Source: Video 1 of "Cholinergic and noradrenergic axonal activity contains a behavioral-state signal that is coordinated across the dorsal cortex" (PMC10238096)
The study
The authors use a two-photon mesoscope to record calcium signals in neuromodulatory axons across the dorsal cortex of awake, head-fixed mice on a running wheel, while recording face movement, pupil diameter and walking.

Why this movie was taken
It shows the recording method and one example session. It opens with the headpost, a coarse atlas map of cortical regions (anterior at top), the 8 mm cranial window and the 5 × 5 mm imaging area; an epifluorescence image with red squares marks four imaged regions (ROIs). The data layout follows: ROI positions (top left), face video (top middle), traces (bottom left: orange, dF/F for ROIs 1-4, labelled as axon averages; green, whisker pad motion; magenta, pupil; blue, walking; bar 1 min), and four raw axon videos (right, bar 25 µm). Basal forebrain cholinergic axons express axon-targeted GCaMP6s (virus, ChAT-cre mice; brighter when calcium rises). Playback is 10× real time, without motion correction. Low light keeps the pupil large.

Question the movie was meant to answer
How are the axons and behaviour recorded together, and how does axon fluorescence at the four sites compare over time with the behavioural measures?

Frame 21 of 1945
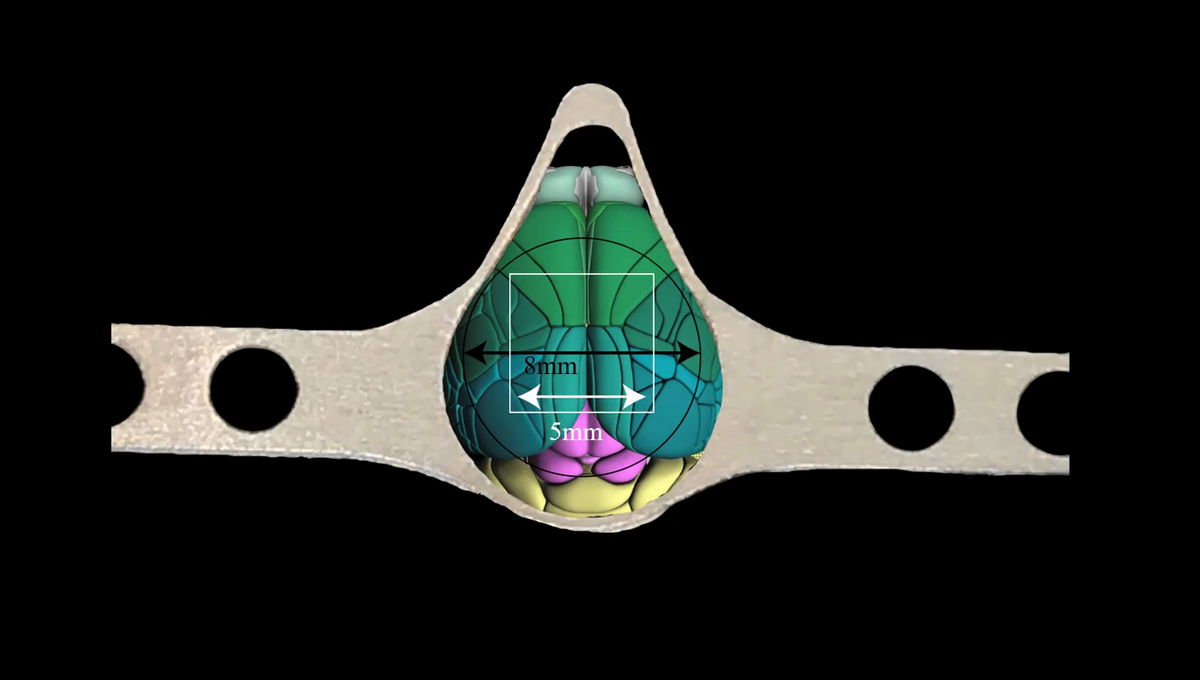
The system is the cholinergic supply to the mouse cortex. Its neurons sit deep in the basal forebrain, outside this dorsal view, and send long, branching axons up into the cortical areas mapped here. When these neurons fire, spikes open voltage-gated calcium channels along the axon and at its release sites. Calcium entry triggers acetylcholine release and brightens the axonal GCaMP6s, so fluorescence is a smoothed, delayed proxy for spiking, not a direct measure of transmitter. Other work shows that acetylcholine, acting on nicotinic and muscarinic receptors, shifts cortex toward an activated state, and that cholinergic activity rises with whisking, pupil dilation and walking.

Different basal forebrain neurons innervate partly different cortical territories, so distant axons could carry one shared arousal signal, local signals, or both. Comparing four sites with behaviour can test this. The 5 mm imaging square lies within the 8 mm window and straddles the midline, reaching from frontal motor areas back through medial somatosensory to retrosplenial and neighbouring posterior cortex, so both hemispheres are accessible at once.

The frame is an atlas drawing inside the headpost, with no axons or behavioural traces yet, so the animal's arousal state and cholinergic activity cannot be judged.

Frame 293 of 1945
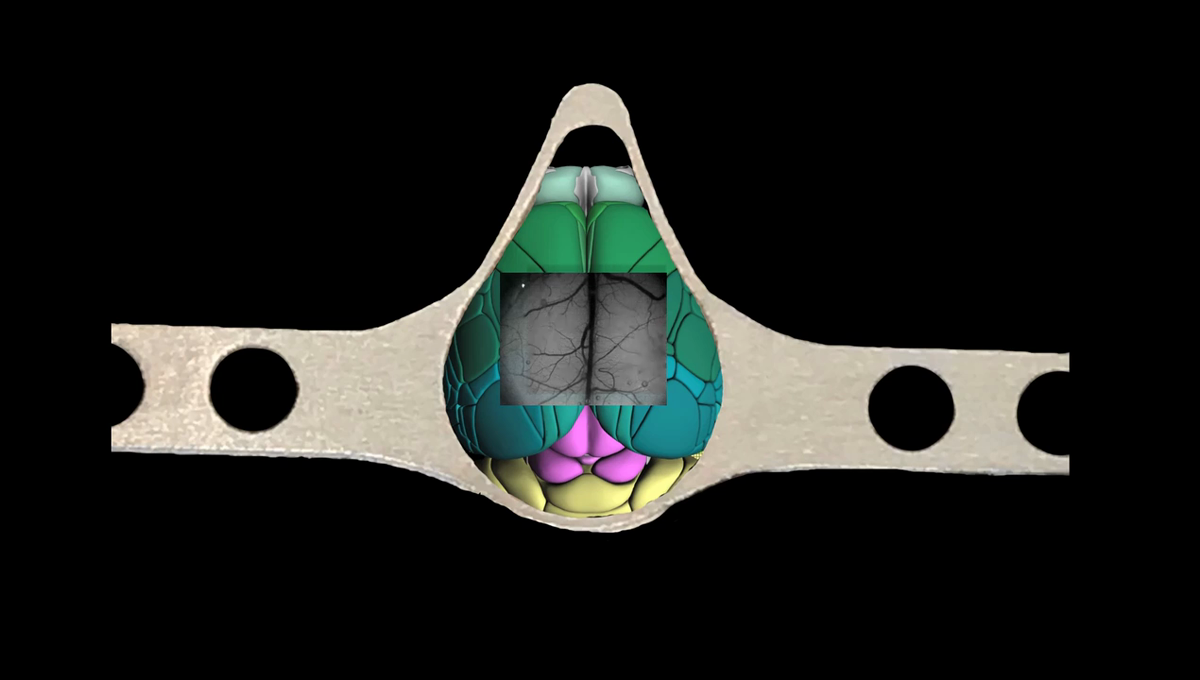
The living cortex now replaces the drawing: the surface vasculature that feeds and drains both hemispheres lies above the tissue the cholinergic axons innervate. The thick dark midline vessel is most likely the superior sagittal sinus, with branching surface vessels, probably mainly veins, converging on it. Vessels look dark in this epifluorescence image because their lumens lack GCaMP and haemoglobin absorbs the light. The diffuse glow between them probably mixes out-of-focus GCaMP6s in the axon plexus with tissue autofluorescence. No single axon is resolved, so this brightness cannot be read as cholinergic activity.

The vessel pattern stays fixed once it has faded in, so this is a reference image and shows no physiological response. Vessels give stable landmarks for placing imaging sites. They also matter physiologically: in other work, arousal and walking change cortical vessel diameter and blood volume, which can alter detected fluorescence. Two-photon imaging of individual axons, away from large vessels, reduces but does not remove that confound.

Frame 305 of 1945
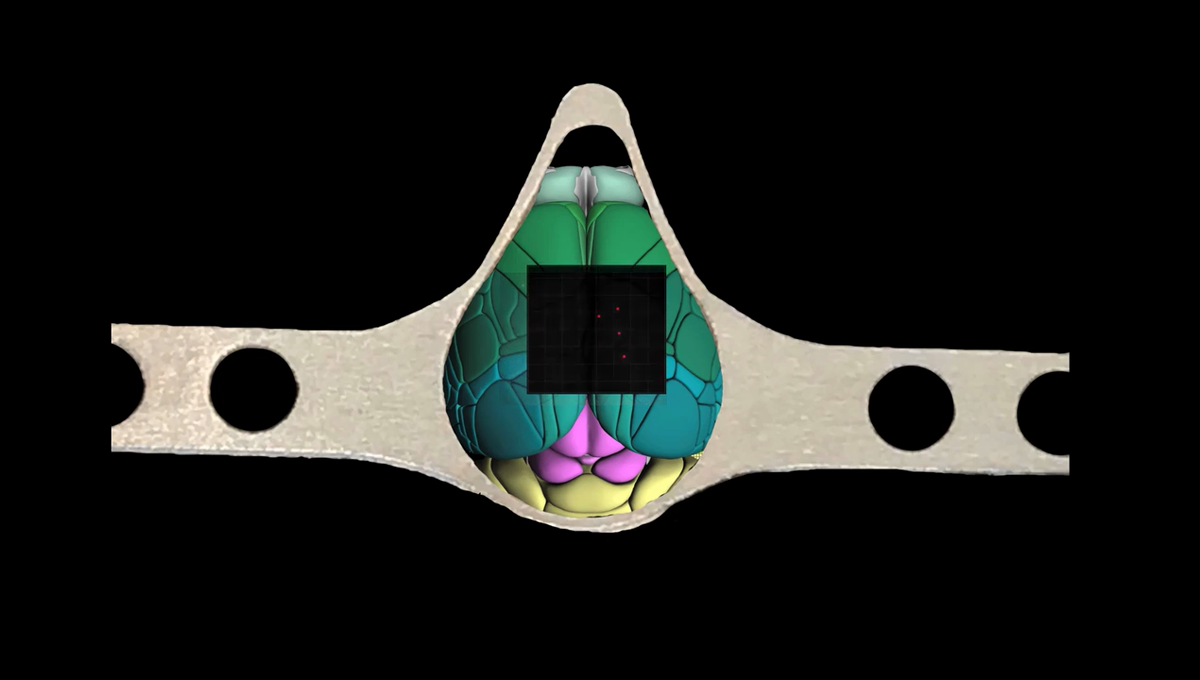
The four sites chosen for recording sample cholinergic axons in one hemisphere only. One lies close to the midline and the other three farther lateral, strung from front to back over roughly 1.7 mm (judged from the 5 mm square). They probably run from posterior motor cortex at the front two sites back to the border of medial somatosensory, parietal and retrosplenial cortex, although the atlas registration is too coarse to name the areas firmly. Although both hemispheres are accessible, these sites can test coordination within one hemisphere but not between the two.

Spacing matters because single basal forebrain cholinergic neurons have more than 1000 branch points and arbors about 2 mm wide on average (PMC4038840). Neighbouring sites, about 0.7-0.9 mm apart, could therefore carry branches of the same cell, which would fire together simply because a spike invades both. Synchrony here could reflect shared axons, shared drive to different neurons, or both.

The cortex darkens because one reference image is replaced by another, whose faint grid suggests a tiled scan, so this is not a fall in axonal calcium. Neither cholinergic activity nor behaviour is shown yet.

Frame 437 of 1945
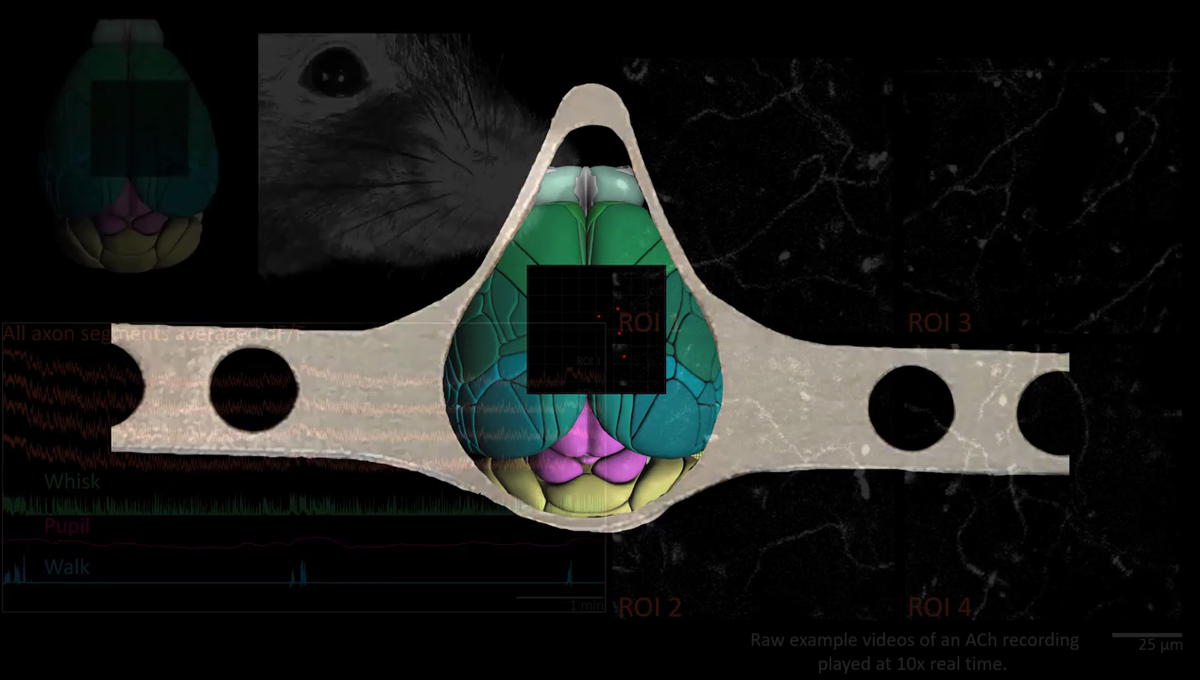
At all four sites, the basal forebrain cholinergic neurons now show their terminal branches: thin, winding axons that cross and fork sparsely through cortex, some with bead-like swellings. These swellings are probably varicosities, where acetylcholine is packaged and released. In other work, many lack a conventional synaptic partner, so transmitter may also spread to nearby cells. The compact bright spots are less certain and could be swollen or out-of-plane axon segments, or autofluorescent material.

The axons brighten only because the display is fading in, so this is not a calcium rise.

The faint traces, about 7 minutes by the 1 min bar, show three brief walking episodes amid much more frequent whisker pad motion. The animal is therefore often active in the face without walking. All four axon traces seem to start high, near the first walk, then sag together, which hints at shared arousal drive, though bleaching or movement could contribute. The overlay is too faint to judge timing.

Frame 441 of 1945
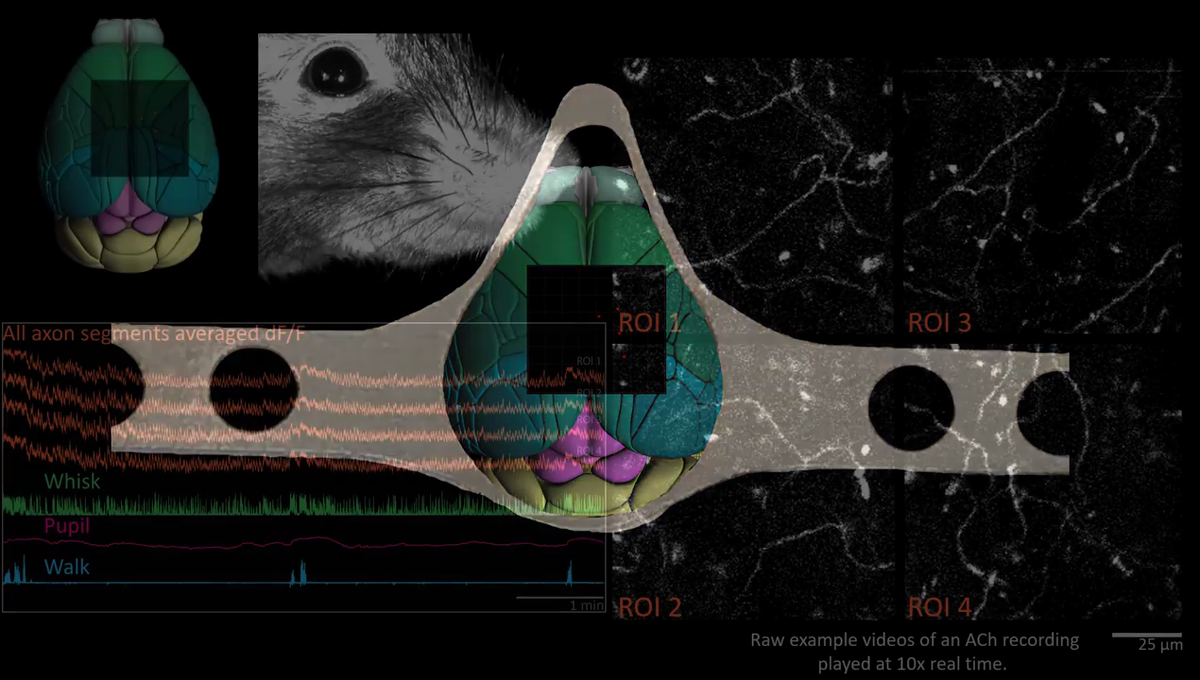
The cholinergic axons at all four sites share calcium responses around walking, now that the session's traces are legible. At the second bout, a little over three minutes in, all four axon averages rise together alongside dense whisker pad motion and a broad pupil dilation. They then sink back over roughly 20-25 s after walking stops. A rise also accompanies the third bout, smaller in most sites and clearest in ROIs 1 and 4, where it nearly matches the second. This strengthens the earlier suggestion of a common arousal signal, although shared axons remain possible.

GCaMP6s typically decays within a few seconds, so indicator kinetics alone cannot explain the tail. The whisker pad stays densely active for most of it, until about 18 s after the wheel stops, so basal forebrain neurons are probably still driven by facial movement and arousal as the averages fall. Blood volume changes or tissue movement could contribute. The bumps differ in size, so shared timing need not mean equal strength at each site.

The early sag follows the first walk but takes about 80-90 s to level out, and it starts two to three times higher than the second response, so bleaching could add to it. The brighter axons themselves reflect the continuing fade-in, not calcium entry.

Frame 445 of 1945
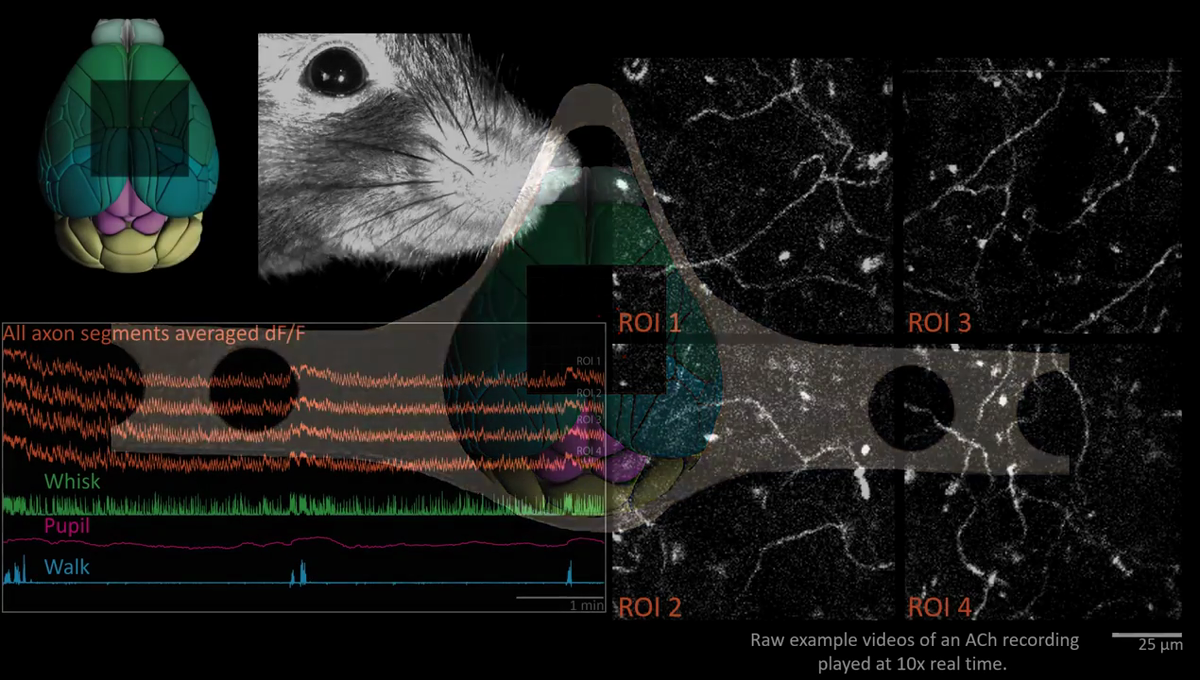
The cholinergic axons show no new response here. The mouse's face and the axons brighten together only because one held image is still fading in, so no change in calcium or movement can be read from them.

The clearer traces add detail between walks. All four axon averages carry small, rapid ripples on a nearly flat baseline while the whisker pad moves often and the wheel stays still. The ripples line up across all four sites (pairwise correlations about 0.6-0.95), so independent detector noise cannot explain them, and they rise with whisker pad motion within about a second (correlation about 0.6-0.7). They are therefore probably brief basal forebrain firing tied to facial movement, though tissue motion shared by the sites could add to them. About 17 s before the second walk, the averages also show a small bump without locomotion.

The pupil widens around the third walk about as much as around the second, although axon calcium rises less at most sites. Arousal and axon calcium thus go up together, but not in fixed proportion.

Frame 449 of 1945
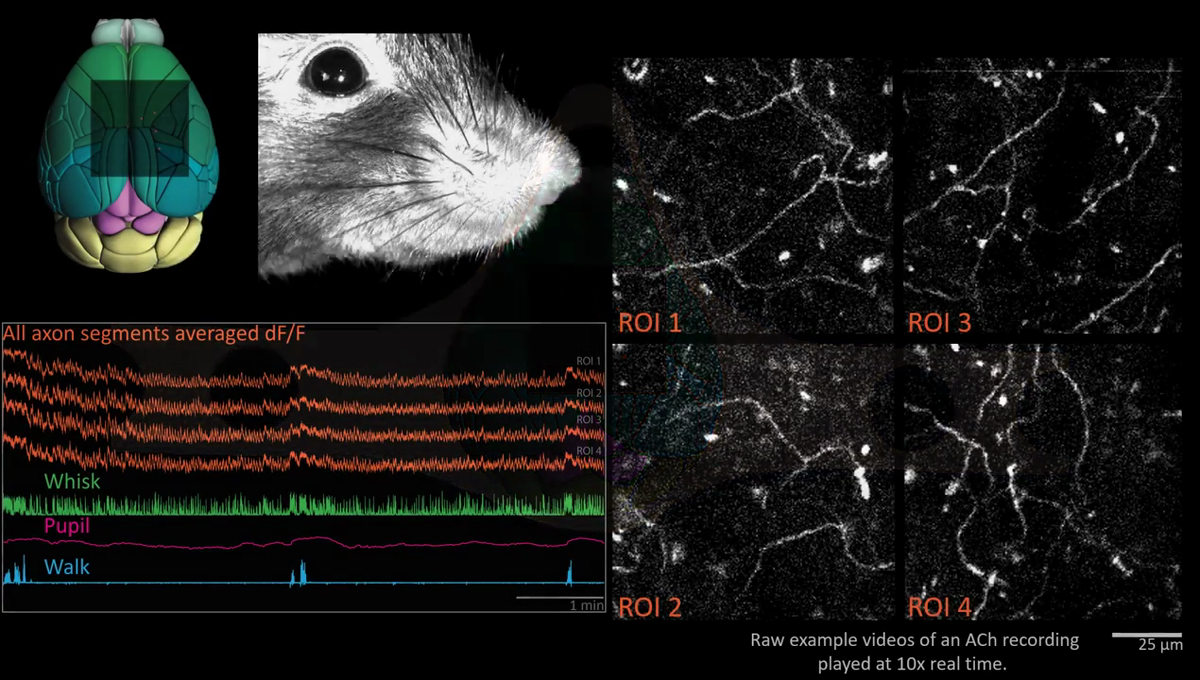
The cholinergic axons show no new calcium event here. They and the face are one held image that brightens only as the display fade finishes, so nothing in them reports activity.

The now unobscured traces refine the second walking response. Walking comes as two bursts about 7 s apart, and all four axon averages step up, dip by a third or more, then climb again before the long decline. The second peak is larger in ROIs 1-3 but about equal to the first in ROI 4, where the dip is deepest. Whisker pad motion pauses over the same gap. Basal forebrain neurons probably fired again with the second burst, adding calcium before the first rise had cleared. A dip lasting seconds fits GCaMP6s kinetics and suggests that a fast, movement-linked component rides on a slower arousal tail. Slow blood volume change alone would be unlikely to produce that notch, but tissue shifting with each burst could.

The small bump before this walk is still present, so axon calcium may rise without locomotion, although its cause remains uncertain.

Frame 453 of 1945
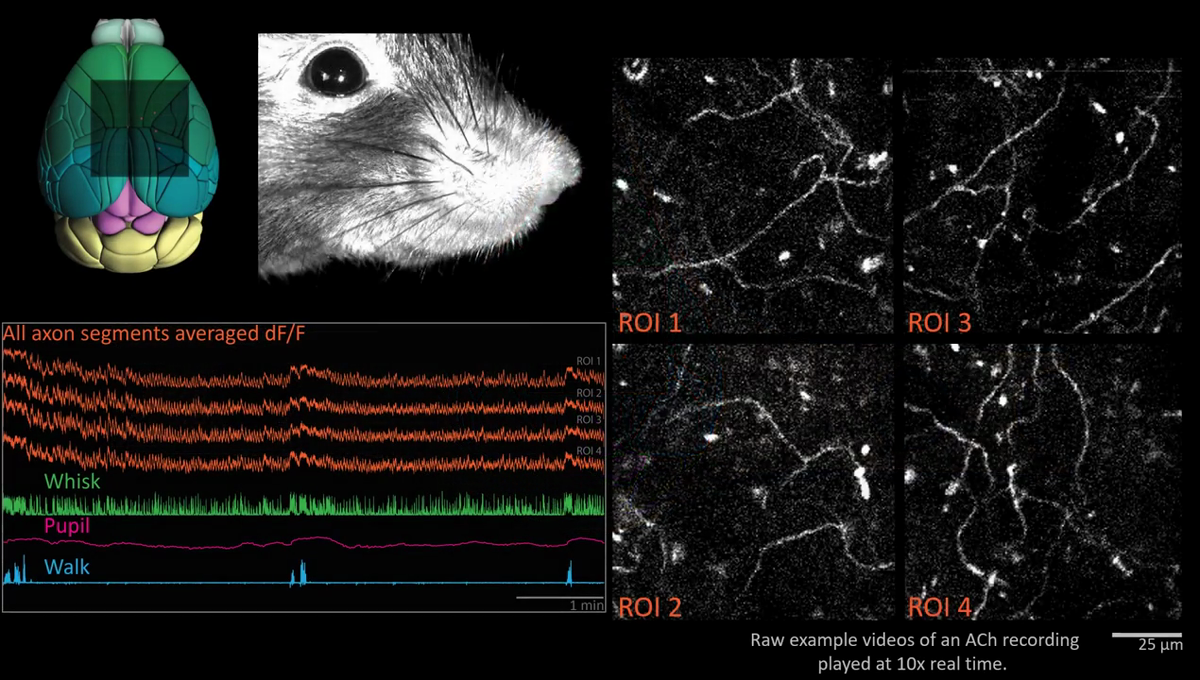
The cholinergic axons and the face are still a held opening image, so their unchanged branches and wide pupil do not tell us that the mouse is at rest or that its axons are quiet. The last of the display fade clears.

The clean traces strengthen one earlier point. The small bump before the second walk steps up abruptly in all four averages, about 17-18 s before locomotion, and declines over several seconds while the wheel stays still. It coincides with a cluster of whisker pad movements. A fast rise and slower fall, shared across sites and matched to facial movement, fits a brief burst of basal forebrain firing read out by GCaMP6s. Facial movement or the arousal that goes with it probably drove the burst, but a brief shift of the tissue could also affect several sites at once.

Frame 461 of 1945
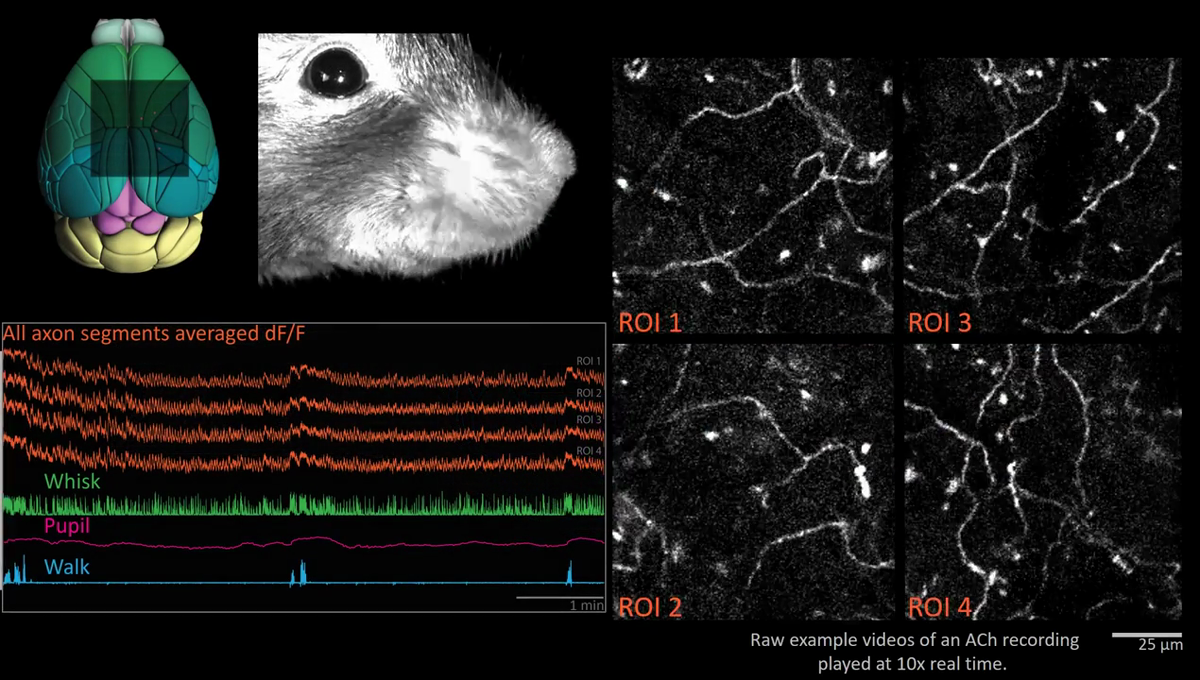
The mouse has begun to move its face vigorously, and its cholinergic axons probably carry more calcium at the same time. The whisker pad changes shape, the nose pulls back slightly and the whiskers blur from fast motion, while the pupil stays wide. Axon branches look brighter and more continuous, clearest in ROIs 1 and 3, where faint side branches now stand out. Basal forebrain neurons probably fire with the whisking, sending spikes into many branches and opening their calcium channels, which would promote acetylcholine release in several cortical places together.

The compact bright spots move by only about 0.5 µm at this point, which argues against a large tissue shift, but a small change of focal plane could also reveal branches in this uncorrected video. Which came first, face or axons, cannot be resolved.

This is the first moving stretch of the recording, and all four averages are already high at its start. The brightening is therefore a gain within an active period, and any earlier rise was not recorded.

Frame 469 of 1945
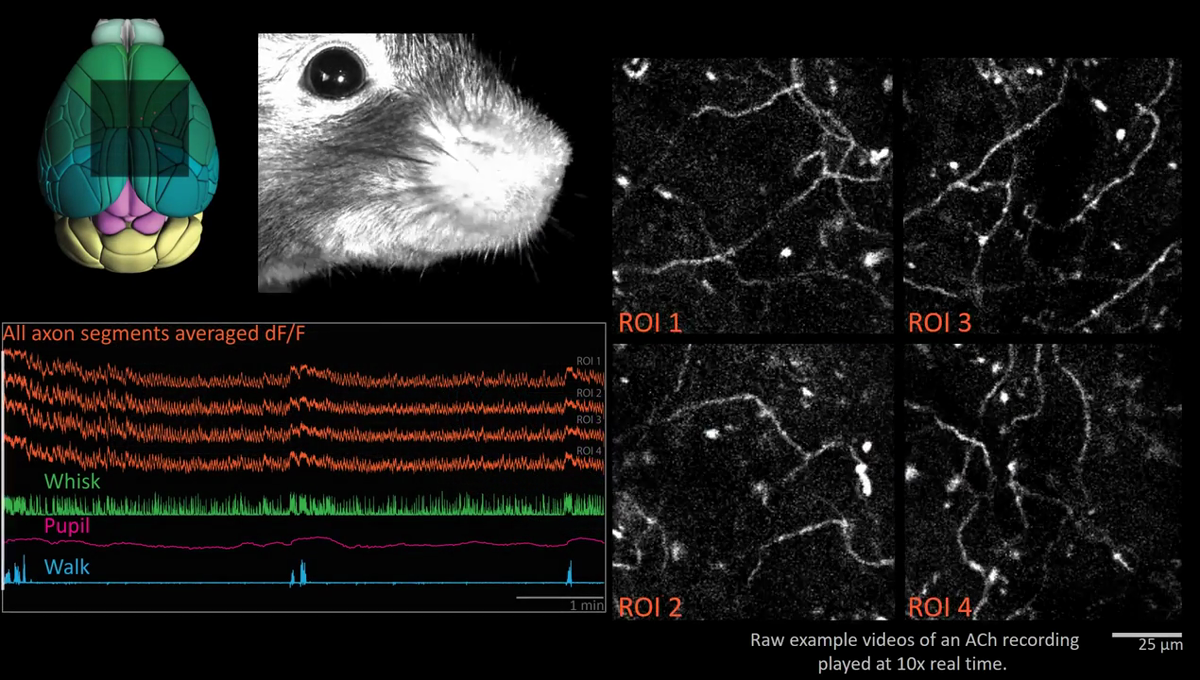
The mouse is still actively moving its face, and its cholinergic axons stay in a high-calcium state. The nose draws back, the whisker pad bunches and changes shape, and the lower face lifts within a few seconds of real time. ROIs 1 and 3 keep their overall axon brightness. ROI 4 loses about a fifth, mostly in its central segment, and a thin side branch in ROI 1 dims while other branches there brighten.

Movement of the brain explains this mixture better than a drop in firing. The tissue at all four sites has shifted together by more than a micrometre since the face began to move, and in ROI 4 the compact bright spots, which should not follow calcium, dim along with the axons. Fine axons are about as thin as that shift, so a matching change in depth would move some segments out of the focal plane and others into it.

The playback cursor sits at the very start of the session, near the first walk, where all four averages form a raised, rippling plateau, so basal forebrain firing is probably still strong.

